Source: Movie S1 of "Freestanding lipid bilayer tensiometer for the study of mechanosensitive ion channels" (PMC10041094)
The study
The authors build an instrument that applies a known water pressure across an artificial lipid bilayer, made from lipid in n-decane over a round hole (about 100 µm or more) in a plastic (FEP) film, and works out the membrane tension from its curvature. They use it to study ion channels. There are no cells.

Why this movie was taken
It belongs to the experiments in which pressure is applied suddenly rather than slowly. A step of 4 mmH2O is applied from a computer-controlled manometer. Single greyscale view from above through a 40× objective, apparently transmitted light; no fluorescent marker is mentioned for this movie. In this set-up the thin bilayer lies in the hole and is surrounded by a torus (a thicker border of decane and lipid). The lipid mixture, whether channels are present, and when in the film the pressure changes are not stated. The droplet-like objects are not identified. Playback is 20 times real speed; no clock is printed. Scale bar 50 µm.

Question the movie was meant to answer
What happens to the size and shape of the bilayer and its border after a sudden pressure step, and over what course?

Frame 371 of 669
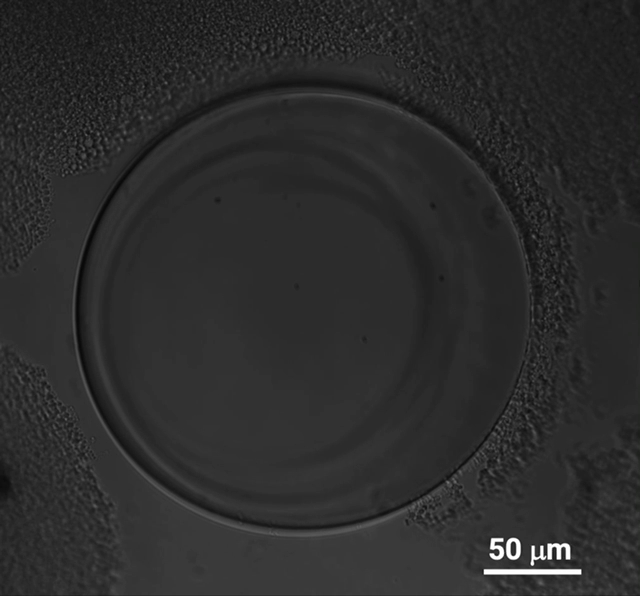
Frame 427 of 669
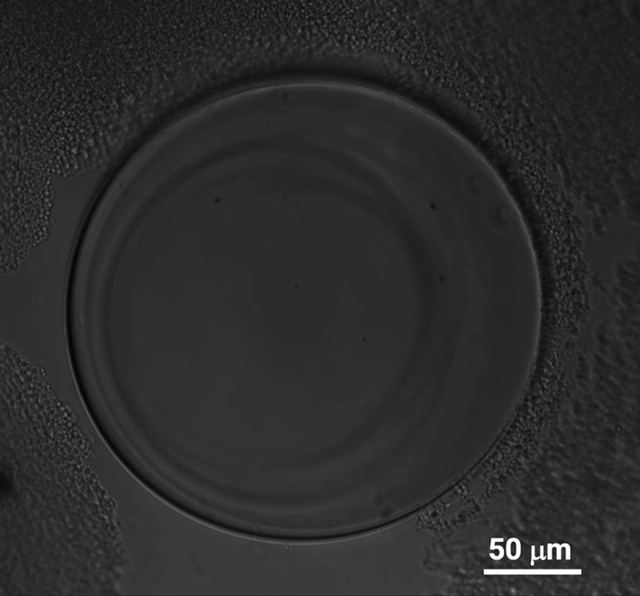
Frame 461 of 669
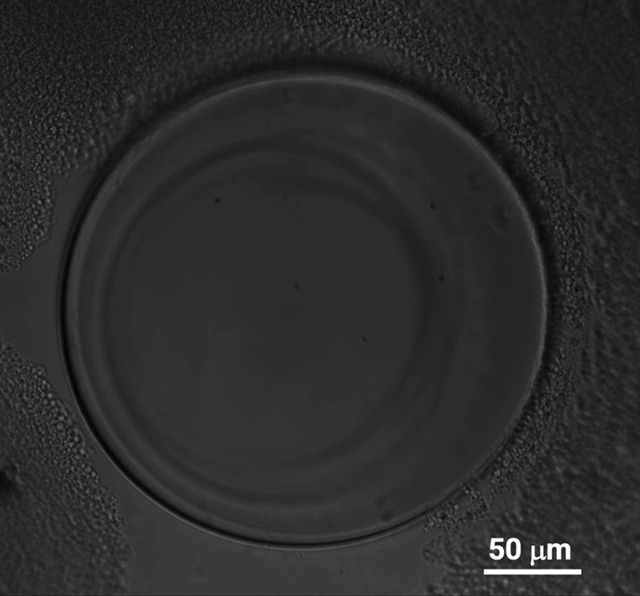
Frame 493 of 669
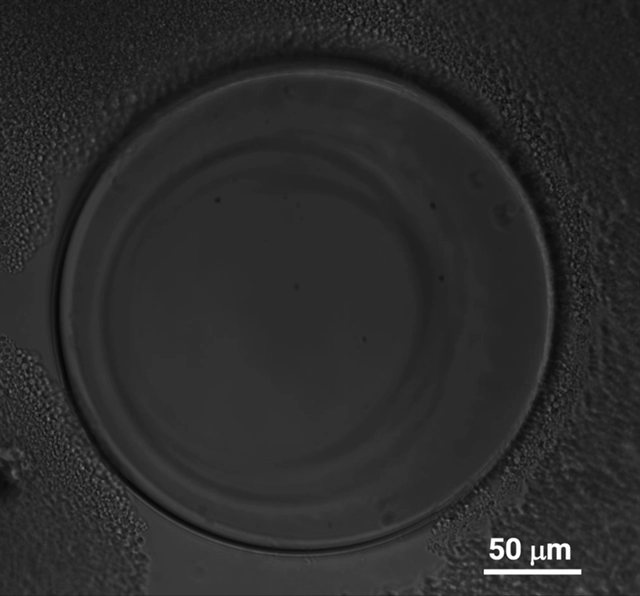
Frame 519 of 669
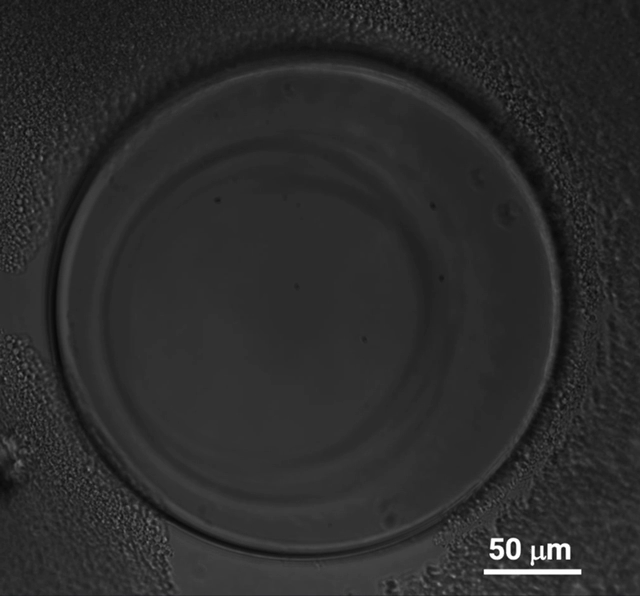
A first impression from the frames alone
Inclusions lag behind the expanding outline, as if new film is added below them and not by stretching everywhere. Seen: over the long run the spots fall behind the outline, which corrects my notes' 'in proportion to the widening'. By rough measurement on the contact sheets, the larger spot lies about 107 µm from the bulge centre at frame 325, 112 µm at 478 and 118 µm at 639, while the outline radius grows from about 112 to 125 to 140 µm. Proportional motion would have put the spot near 133 µm. Inference: if the bulge is near-spherical and the spots ride on its upper half, the film area above the larger spot stays within about 3-4% (cap area near 55,000 µm²), and the second spot gives a similar result from 478 to 639. That would mean little area is added above the spots, with new film supplied from the border or neck. Caveats: a few pixels of error matter near the margin, only two nearby spots are used, and the spots' height is unknown.

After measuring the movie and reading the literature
Spots lag as a lipid bubble grows
As an artificial lipid film balloons under pressure, six of seven tracked specks move outward more slowly than its edge, but only the two originally noted keep the same film area above them, so the movie does not show where new film is added.

A lipid film over a hole, held under constant pressure, swells past a hemisphere into a bubble wider than its hole. A bilayer tolerates only a few percent of stretch (established knowledge), so most new area must be new material. Marks riding on the film could show where it enters: if it is fed in at the rim, marks near the top should fall behind the outline; if the whole film dilates, they should keep pace.

The decisive test of the first reader's strong claim came out against it. Film area above a mark stayed within 5% over frames 445-637 for only 2 of 7 marks, the two spots the reader used; the other five gained 8-37%, where uniform stretching would give 29%. The outline's centre also moves toward those two spots, which exaggerates their lag.

The lag itself is real but not universal. Six of seven marks fall behind the outline; one at lower left moves slightly ahead. Four of the seven are shown to ride on the film, because at rupture they move with the outline and then vanish while static marks stay; the other three were not tested in this way. The two named spots first appear from behind the margin, as marks crossing the equator should.

Distances along the sphere between the four confirmed riders do not depend on where the top lies. Those listed grow 7-16% while the radius grows about 14%. A joint fit with free tilt puts the gain about halfway between none and uniform, whichever of six marks is left out. Neither pure model fits, and which one is worse depends on the marks chosen. Simulated independent drift did not produce the halfway value from either limit in eight runs each, but coherent drift and a non-spherical shape were not simulated, and heights were never measured. Specks do drift across the flat film of Movie S2, which offers no overhanging growth to compare. Everything here is one bulge in one movie.

The source paper already says lipid moves from the torus into the bilayer and plots the runaway growth, apparently from this recording, and draws the torus as a lipid store. Specific capacitance is roughly flat after about 100 s while area about doubles, which argues against thinning, though it rests on the same video-derived area. Another paper calls the role of border lipid under pressure unknown. What is new is only the marker tracking: modest support for an expected mechanism. Supply from the border is inferred, not seen.

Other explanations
1. Purely uniform dilation (about 5%). For: S1-S2 separation grows 16%, S14's cap grows 37%, and uniform beats fixed area in the set S1, S2, S3, S8, S14. Against: 6 of 7 ratios fall; rms 1.73-2.15 px versus 0.72-0.96 px with n free.

2. Rider drift, or sideways or tilting growth, accounts for much of the lag pattern (about 25%, can combine with the best explanation). For: the upper-right marks lag most and the lower-left mark not at all, the direction in which the centre moves (about 14 px); fitted tilt changes by several degrees; specks drift in Movie S2. Against: tilt is free in the fit and n stays near 0.5; simulated independent drift of 6 px alone did not carry n=0 up to 0.5 or n=1 down to it in 8 runs each. Coherent drift toward the top is not tested.

3. Defocused rim or non-spherical bulge (about 10%). For: rim turns from sharp to a wide band; circle scatter 3-5 px. Against: changing R by 0 to +8 px moves n by less than 0.1. Heights were never measured.

4. Both modes in the film (about 5-12%): see novel case.

5. Marks on the plastic: excluded for S1, S2, S3 and S8; S11-S13 are static marks; not tested for S8b, S10b, S14.

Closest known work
Nearest: PMC10041094 (source, opened): same film, states lipid enters from the torus. Left as new: only the tracking of marks, one bulge, 7 marks, which gives weak spatial evidence.

PMC9144669 (opened, passages): planar membrane under pressure, capacitance rises; says it is not known whether extra area uses Plateau-Gibbs border lipid or the border acts as a fixed edge. Same question, no marker tracking in those passages.

PMC11192074 (opened, passages): particle tracking on freestanding bilayers over FEP holes with a torus; no inflation test in those passages.

PMC9959114 (opened, border terms not found): bending rigidity of large planar bilayers from capacitance.

PMC9240920 (not opened, abstract only): surfactant transport around a foam meniscus.

Five searches of titles and abstracts of open papers found none tracking marks on an inflating lipid film; older physical chemistry is poorly covered.

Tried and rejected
Tracks S4-S7, S9, S10 rode the bright ring. S11-S13 are stationary. Log-log exponents of radius against R depend on whether the centre is fixed or fitted (S1 0.7 or 0.2; S8 0.7 or 0.9). My earlier statement that all main riders lag was widened to 7 marks, and S14 went against it. The constant-cap reading was dropped for the whole film (2 of 7). Movie S2 gave no comparable test.

